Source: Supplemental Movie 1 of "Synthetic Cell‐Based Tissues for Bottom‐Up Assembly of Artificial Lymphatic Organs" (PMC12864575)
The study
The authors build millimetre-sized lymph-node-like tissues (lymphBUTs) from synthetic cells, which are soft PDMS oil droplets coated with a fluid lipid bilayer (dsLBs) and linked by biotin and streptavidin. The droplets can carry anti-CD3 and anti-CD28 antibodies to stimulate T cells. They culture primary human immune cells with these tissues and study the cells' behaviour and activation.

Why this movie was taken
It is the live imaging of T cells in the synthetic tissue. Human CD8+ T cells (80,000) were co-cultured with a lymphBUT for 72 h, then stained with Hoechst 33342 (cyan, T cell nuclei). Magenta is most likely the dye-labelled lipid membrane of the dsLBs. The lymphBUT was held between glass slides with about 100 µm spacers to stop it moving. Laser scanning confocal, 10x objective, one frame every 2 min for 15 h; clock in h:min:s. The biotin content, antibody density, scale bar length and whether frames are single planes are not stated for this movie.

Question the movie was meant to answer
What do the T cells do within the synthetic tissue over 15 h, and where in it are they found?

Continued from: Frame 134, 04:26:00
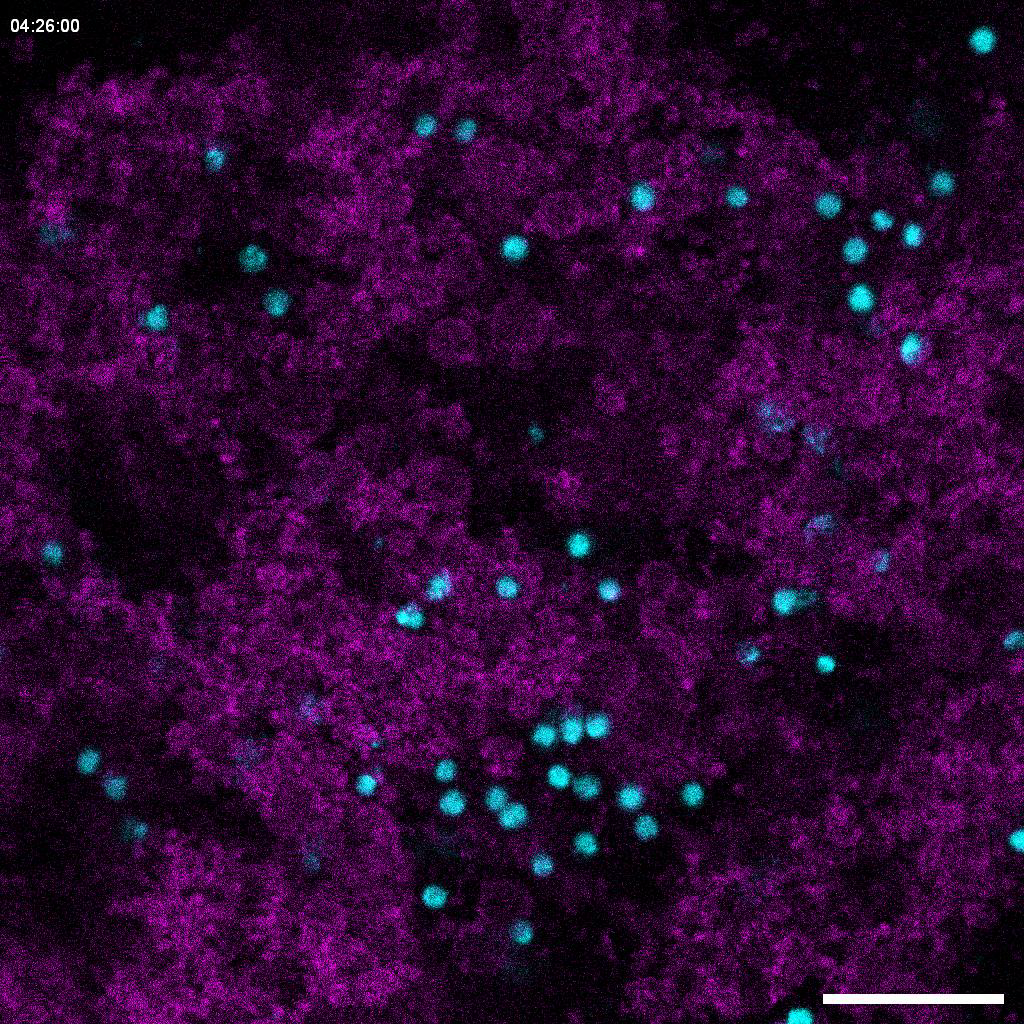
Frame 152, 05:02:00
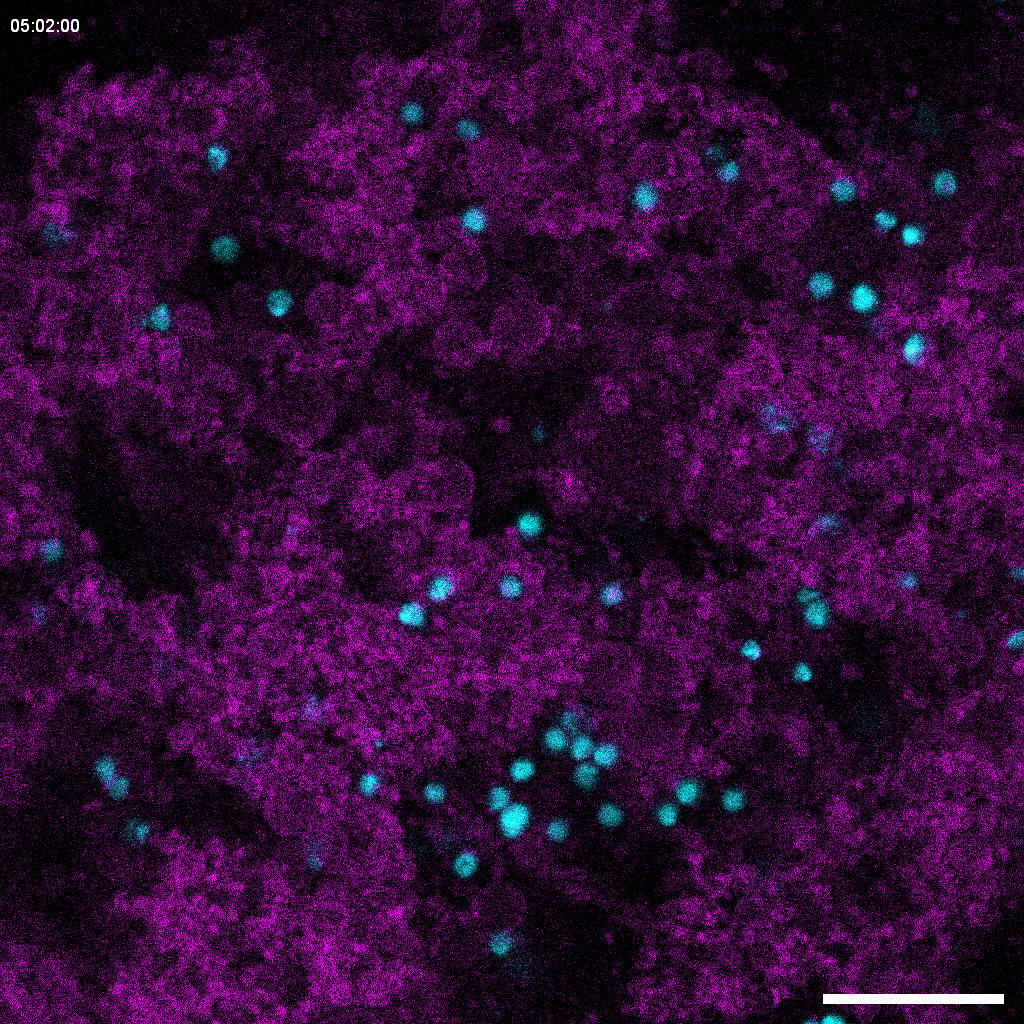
The T cells now show two kinds of contact: a loose group that moves as a unit, and partners that come and go around it. At the lower gap's rim, the row of three keeps its spacing while tilting, as expected if the cells stick to each other or share a shifting droplet surface. Two cells settle beneath it by 4:44; one stays, while the other has parted leftward by 5:02. In the clump nearby, an arriving cell packs in by 4:38, slips to the bottom, then appears to overlap one of the clump's two fixed cells.

Three cells in the gap's right part shift outward together by about two nuclear diameters while a fourth beside them turns back up, so local flow or coincidence could move some cells but not all.

The climbing cell near the left gap now stalls, wavering within about a nuclear diameter, so its earlier run did not mark a lasting direction. Three cells of the row among the droplets hold, while the fourth hovers nearby at the droplet edge. I see no division.

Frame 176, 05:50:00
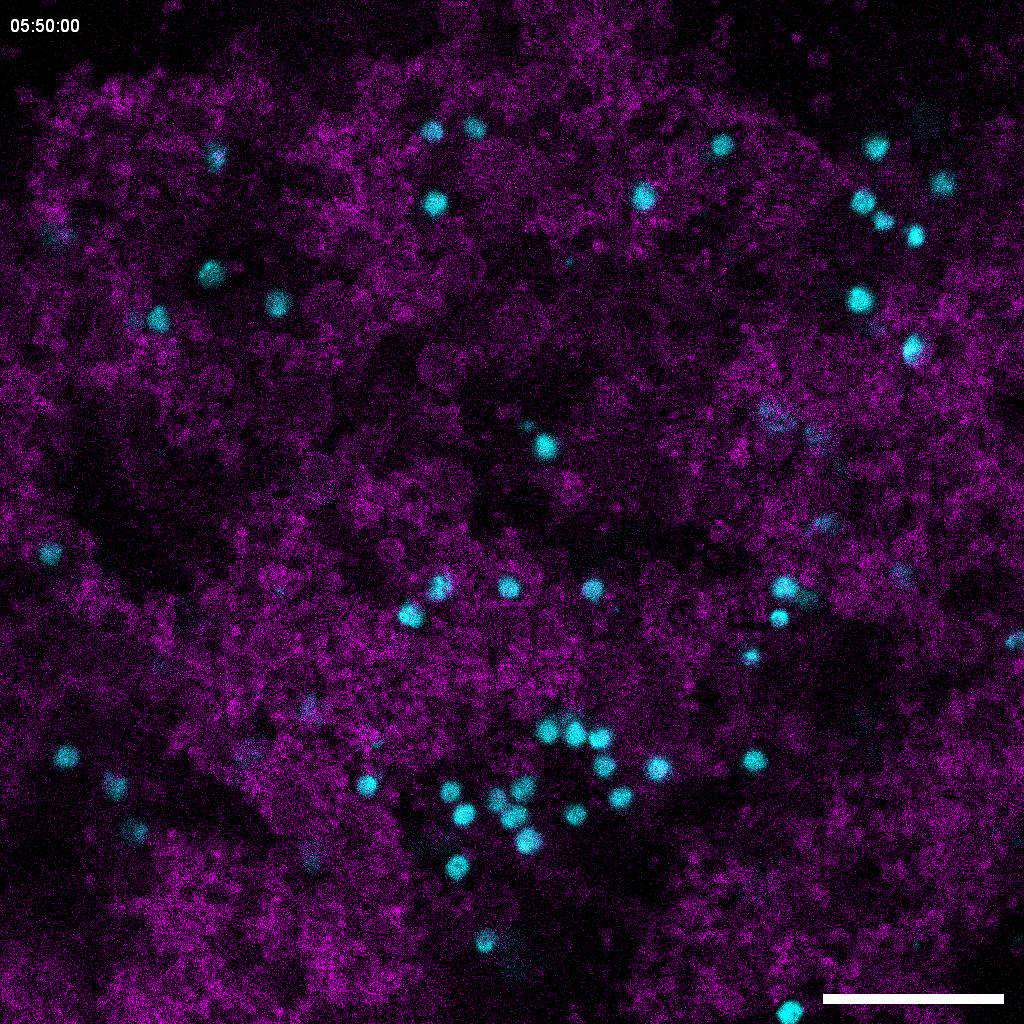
T cells at the tissue's upper right show clear touch-and-go contact. One slides against the bright stayer by 5:10 and remains there about 8 min. It then climbs roughly three nuclear diameters and stops beside two cells near the tissue edge by 5:42, after an earlier neighbour has moved outward. Brief, scanning-type adhesion would give the stops; the run between them is short enough for random wandering, and antibody engagement cannot be judged from nuclei.

The remaining central-gap cell also rises about three diameters, then slows beside a dim body. The climber from the left gap approaches a stayer by 5:34 and turns back, and a small nucleus in the right-hand gap circles a bright cell parked beside a dim one, as wandering in a pocket would produce.

In the lower gap, the rim trio tilts back yet stays together, while the clump tightens around 5:42 and reopens by 5:50. Three cells of the row among the droplets hold; the fourth, loose since about 1:30, moves within two diameters or so at the droplet edge, as if confined or weakly tethered. I see no division.

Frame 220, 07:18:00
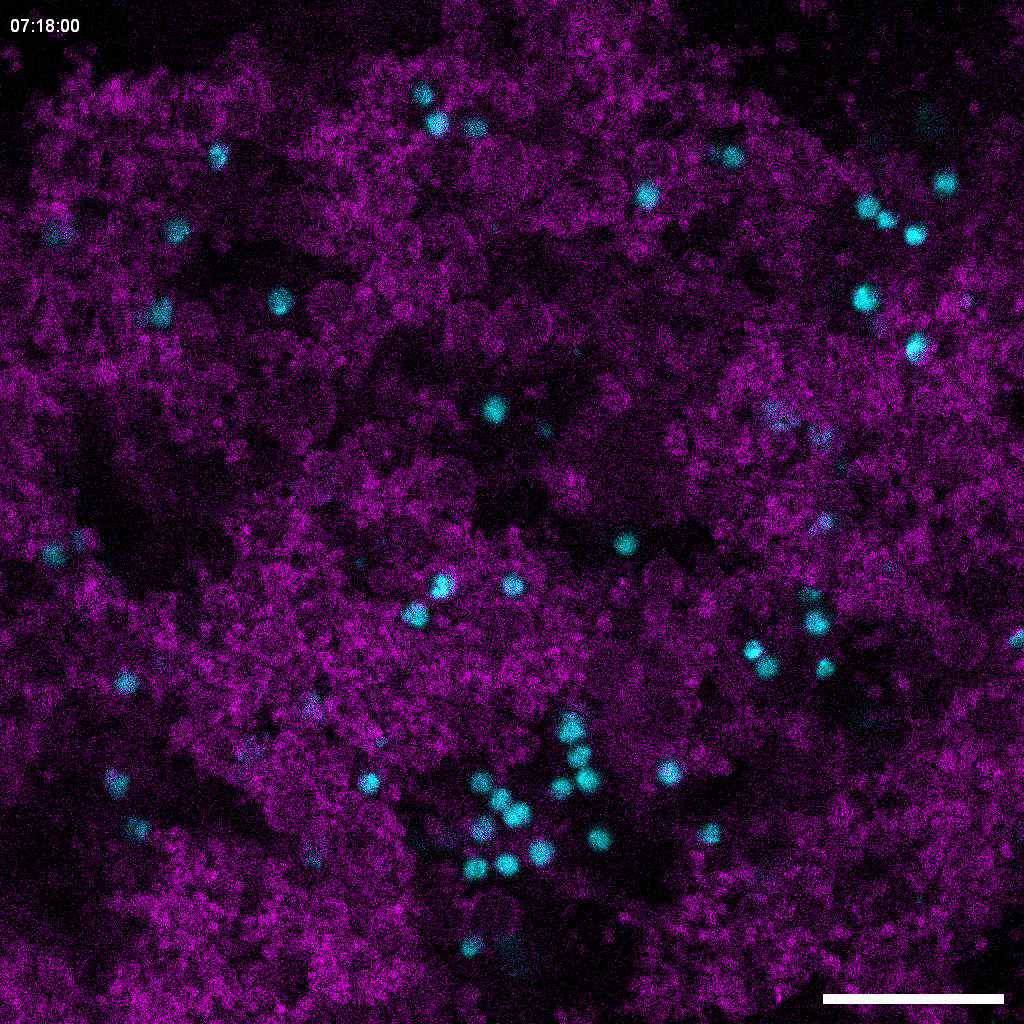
The T cells show their strongest evidence yet of holding onto one another. At the lower gap's rim, the trio and the cell below it turn together from a row toward a column, mostly after 6:34, roughly keeping their spacing. Independent wandering should scatter four cells, so they probably adhere to each other, though a shared surface turning beneath them would look similar.

Wanderers are also being captured. High in the tissue, a bright cell climbs to two others and stops against them by 7:08, making a second small group; one of its partners has been parked there since the first hour. At the lower left of the lower gap, a once-mobile cell has stayed within about a nuclear diameter since roughly 5:20. Other contact is still brief: a cell in the upper-left pocket, the earlier climber from the left gap, rises about three diameters to a stayer, remains from about 6:48 to 7:04, then leaves.

Holding is reversible too: the fourth cell of the held row, long loose at the droplet edge, moves out into the central gap after 6:48. At the upper right, a cell leaves the tissue edge, travels about five diameters outward by 6:20, and is out of view by 7:04. I see no division.

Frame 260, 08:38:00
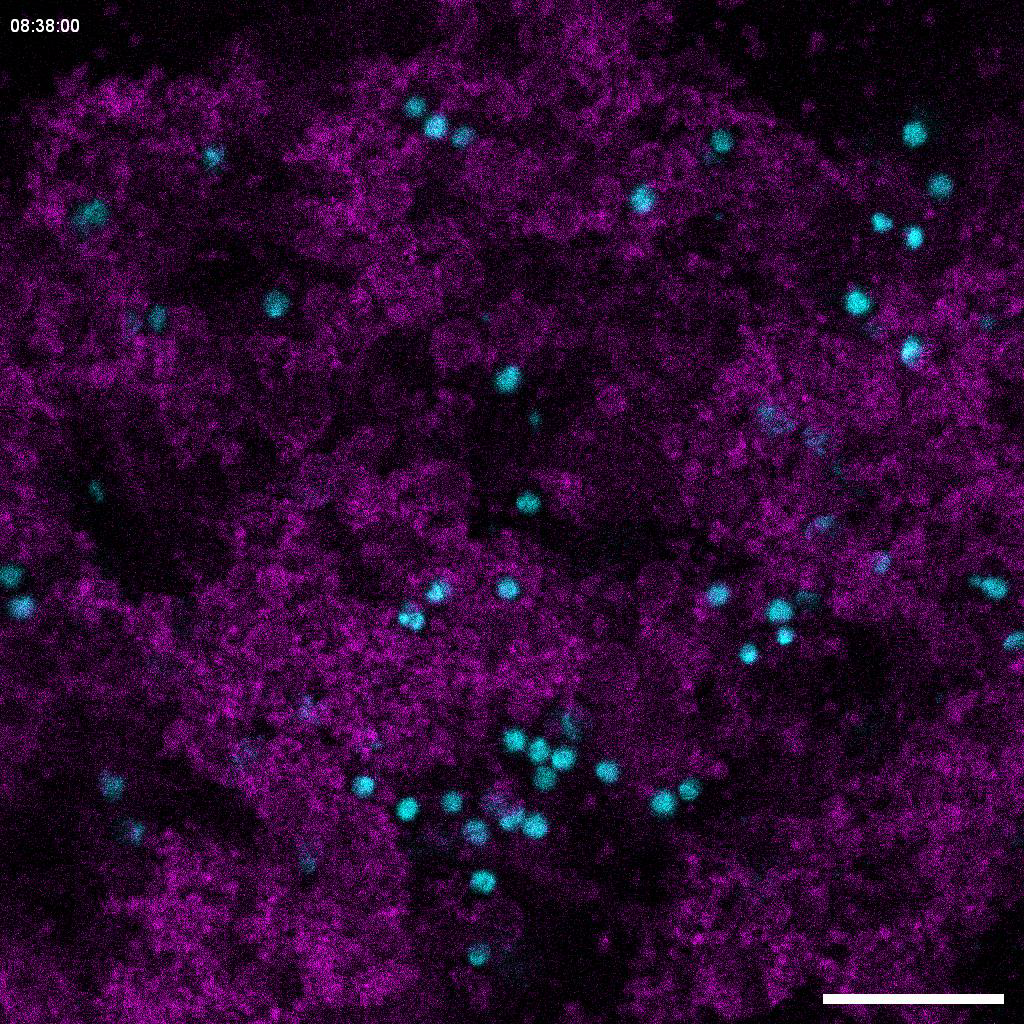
The T cells at the lower gap's rim continue to behave as one adherent group. By 7:44 the four swing from a column back to a tilted row and shift left by about a nuclear diameter, leaving a dim cell behind, then hold their spacing to 8:38. The nearby droplets barely rearrange, so cell-cell adhesion now looks likelier than a turning surface. A fifth cell climbs to the group, touches it around 8:24, then edges off. The new trio high in the tissue also stays together, though it loosens briefly around 8:10.

Other contacts are looser. Two cells to the right meet by 7:44, part by 7:58, then rejoin from 8:12. The upper-left visitor descends to a second stayer by 7:32, leaves, and reaches a dim cell by 8:24, as scanning or chance would produce.

The cell that left the held row crosses the central gap leftward, about four diameters, mostly after 8:16. Across the movers, steps keep no direction, so this late run may be a lucky stretch of a random walk. The remaining three stay put; the leftmost nucleus looks notched, too unclear to call division or death.

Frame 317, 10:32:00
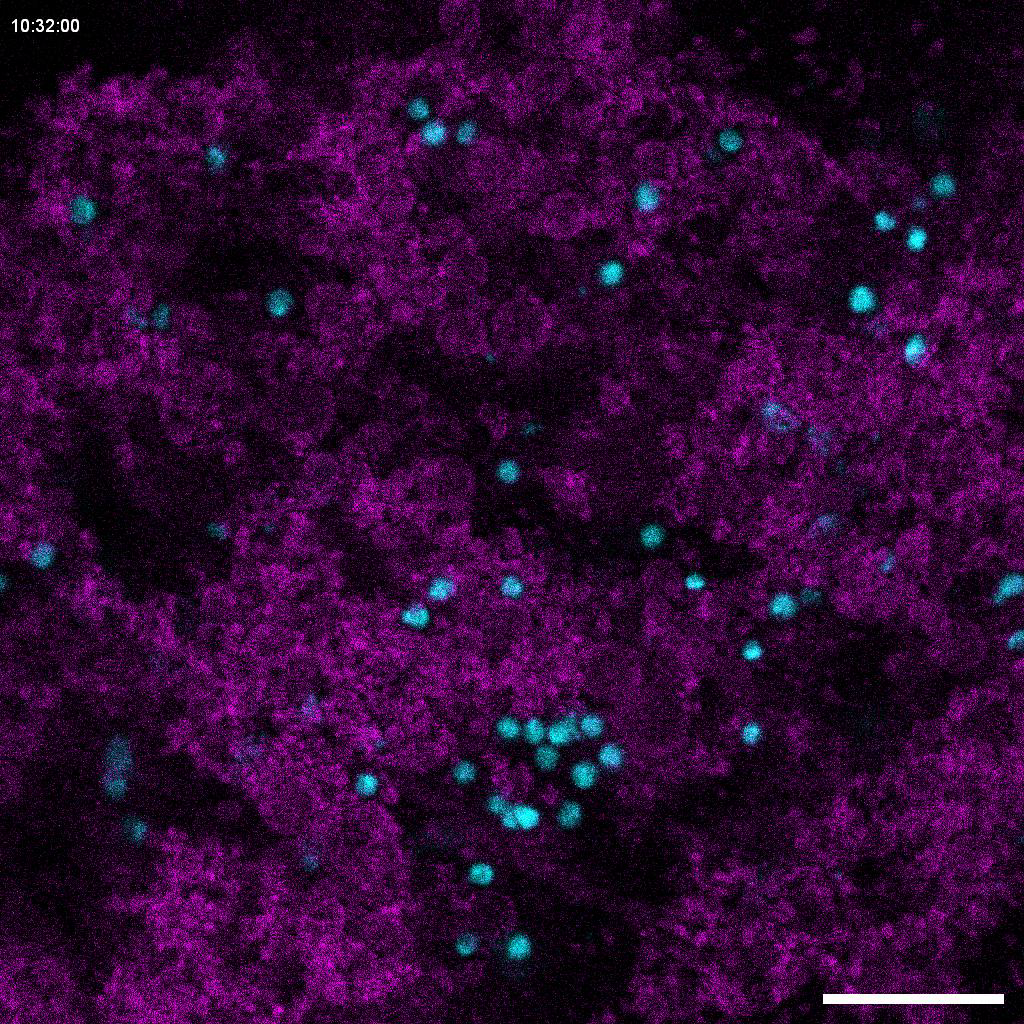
The T cells are building up the group at the lower gap's rim. The four-cell core keeps its spacing while a fifth, touching it by 8:56, backs off around 9:16, then returns and stays. Others close in from the right, and one climbs out of the clump below, making roughly seven by 10:12. Arrivals from different directions suggest that wandering cells bump into the group and stick, though a local attractant or a favoured droplet surface could also collect them. The upper-left visitor has likewise stayed beside its dim neighbour since the last interval.

The upper central cell makes a long run: from about 8:56 it travels up and right for roughly six nuclear diameters, then slows after 10:12. Crawling could do this, but among dozens of random walkers one or two such runs are expected. To its lower right, two small bright nuclei overlap at 8:56 and part; one then trails a larger cell toward the central gap.

Another cell leaves the upper-right edge and is gone from view by 10:12. The held three stay, and the notched nucleus regains a single outline, which argues against division.

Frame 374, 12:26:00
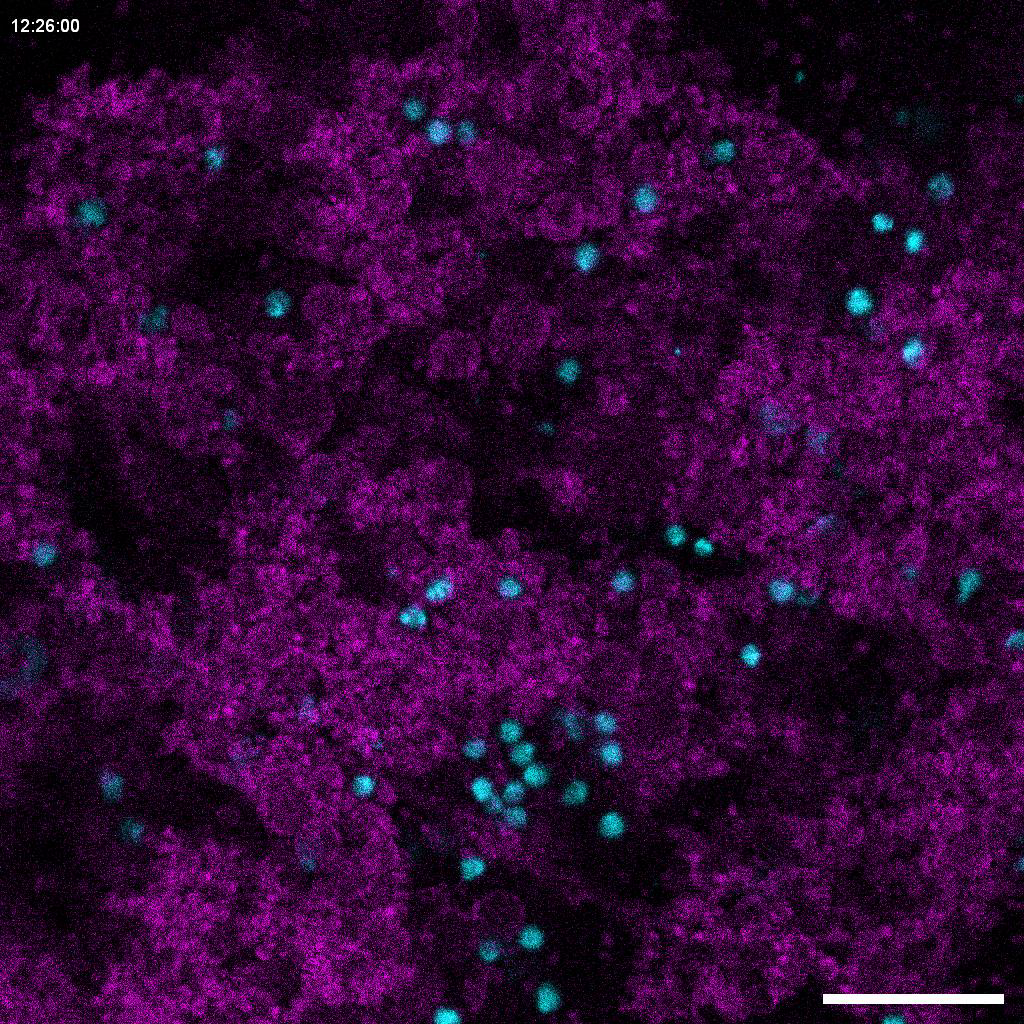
The T cell group at the lower gap's rim keeps its core but not its recruits. The four core cells rock between level and tilted rows until 12:08, then swing steeply into a line reaching the clump below by 12:26. Their right-hand companions do not turn with them and a space opens, so the build-up I described was looser contact around an adherent core. A clump cell appears to leave by 11:10 and return by 11:48.

The longest journey is interrupted by a contact: a cell below the right-hand stayer wanders up, rests against it from about 11:16 until after 11:36 while slipping round to its far side, then reaches a small bright nucleus in the central gap by 12:00, about eight diameters from its start. It backtracks on the way, and this cell's large, undirected steps could take it this far, so the trip does not prove crawling. A neighbour descends from that gap to settle among droplets, arguing against one shared flow. Another central cell climbs, pauses for over half an hour, then moves right.

The held three stay, as do the upper trio and the cell that stopped at the lower left of the gap. Extra nuclei at the lower edge probably entered from outside, and I see no division.

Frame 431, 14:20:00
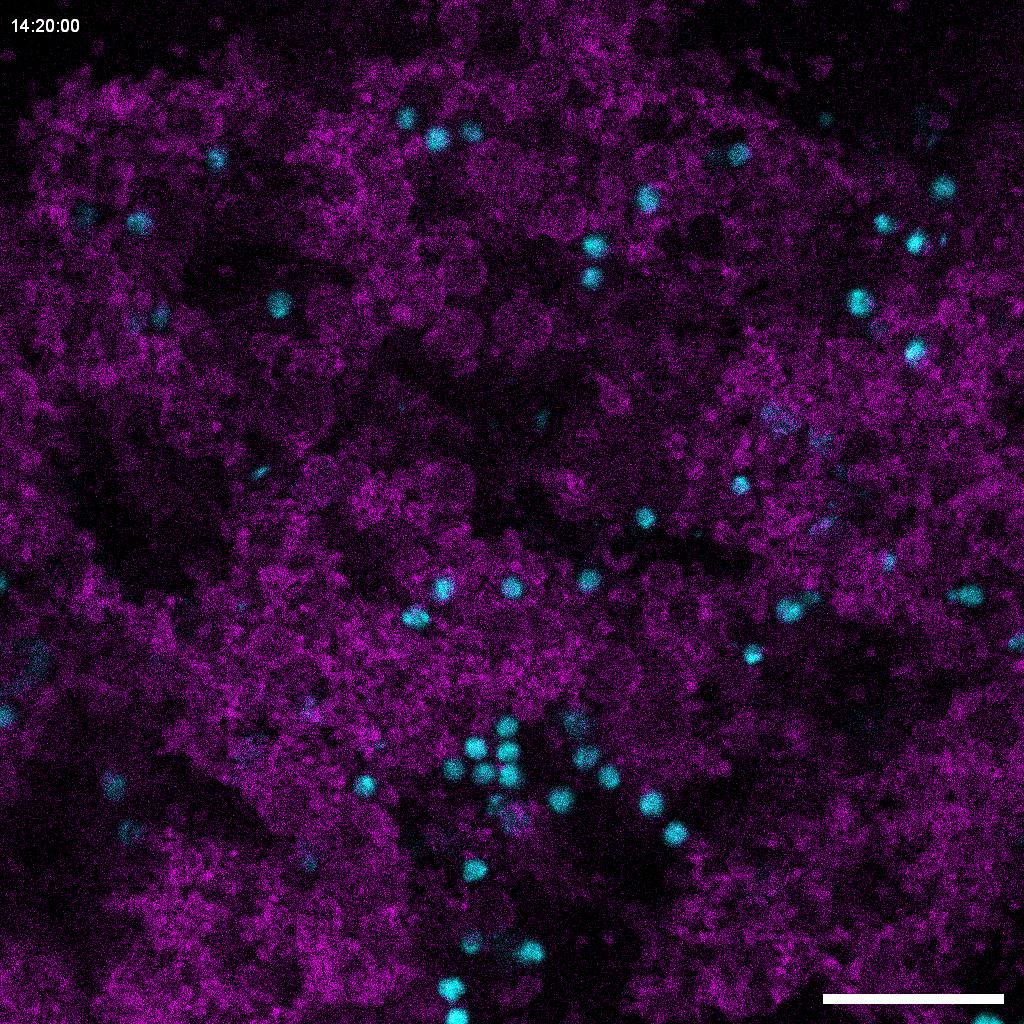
The T cells at the lower gap's rim now pack into a tight knot with cells from the clump. The line of core cells turns steadily upright, keeping its close spacing, while clump cells move up its left side from about 13:04; by 14:20 six nuclei sit side by side. Adhesion between cells explains this best, though a shared pocket could help. The clump's two fixed cells stay below the knot, now dimmer, probably because they sit slightly out of focus. The right-hand companions spread outward after 14:00.

A cell from the bottom of the gap climbs up and right over the interval, about seven nuclear diameters, while another takes its place below. It pauses and doubles back on the way, and the movers as a whole still show no memory of direction, so one long trip is not evidence of crawling. In the upper central gap, a climbing cell catches a neighbour that shifts left and returns, and they end touching.

The pair I described as remaining in the central gap had parted by 12:44: one settles at a droplet border, the other wanders left. A right-hand stayer leaves its dim partner and returns by 13:04. The held three stay put, and I see no division.

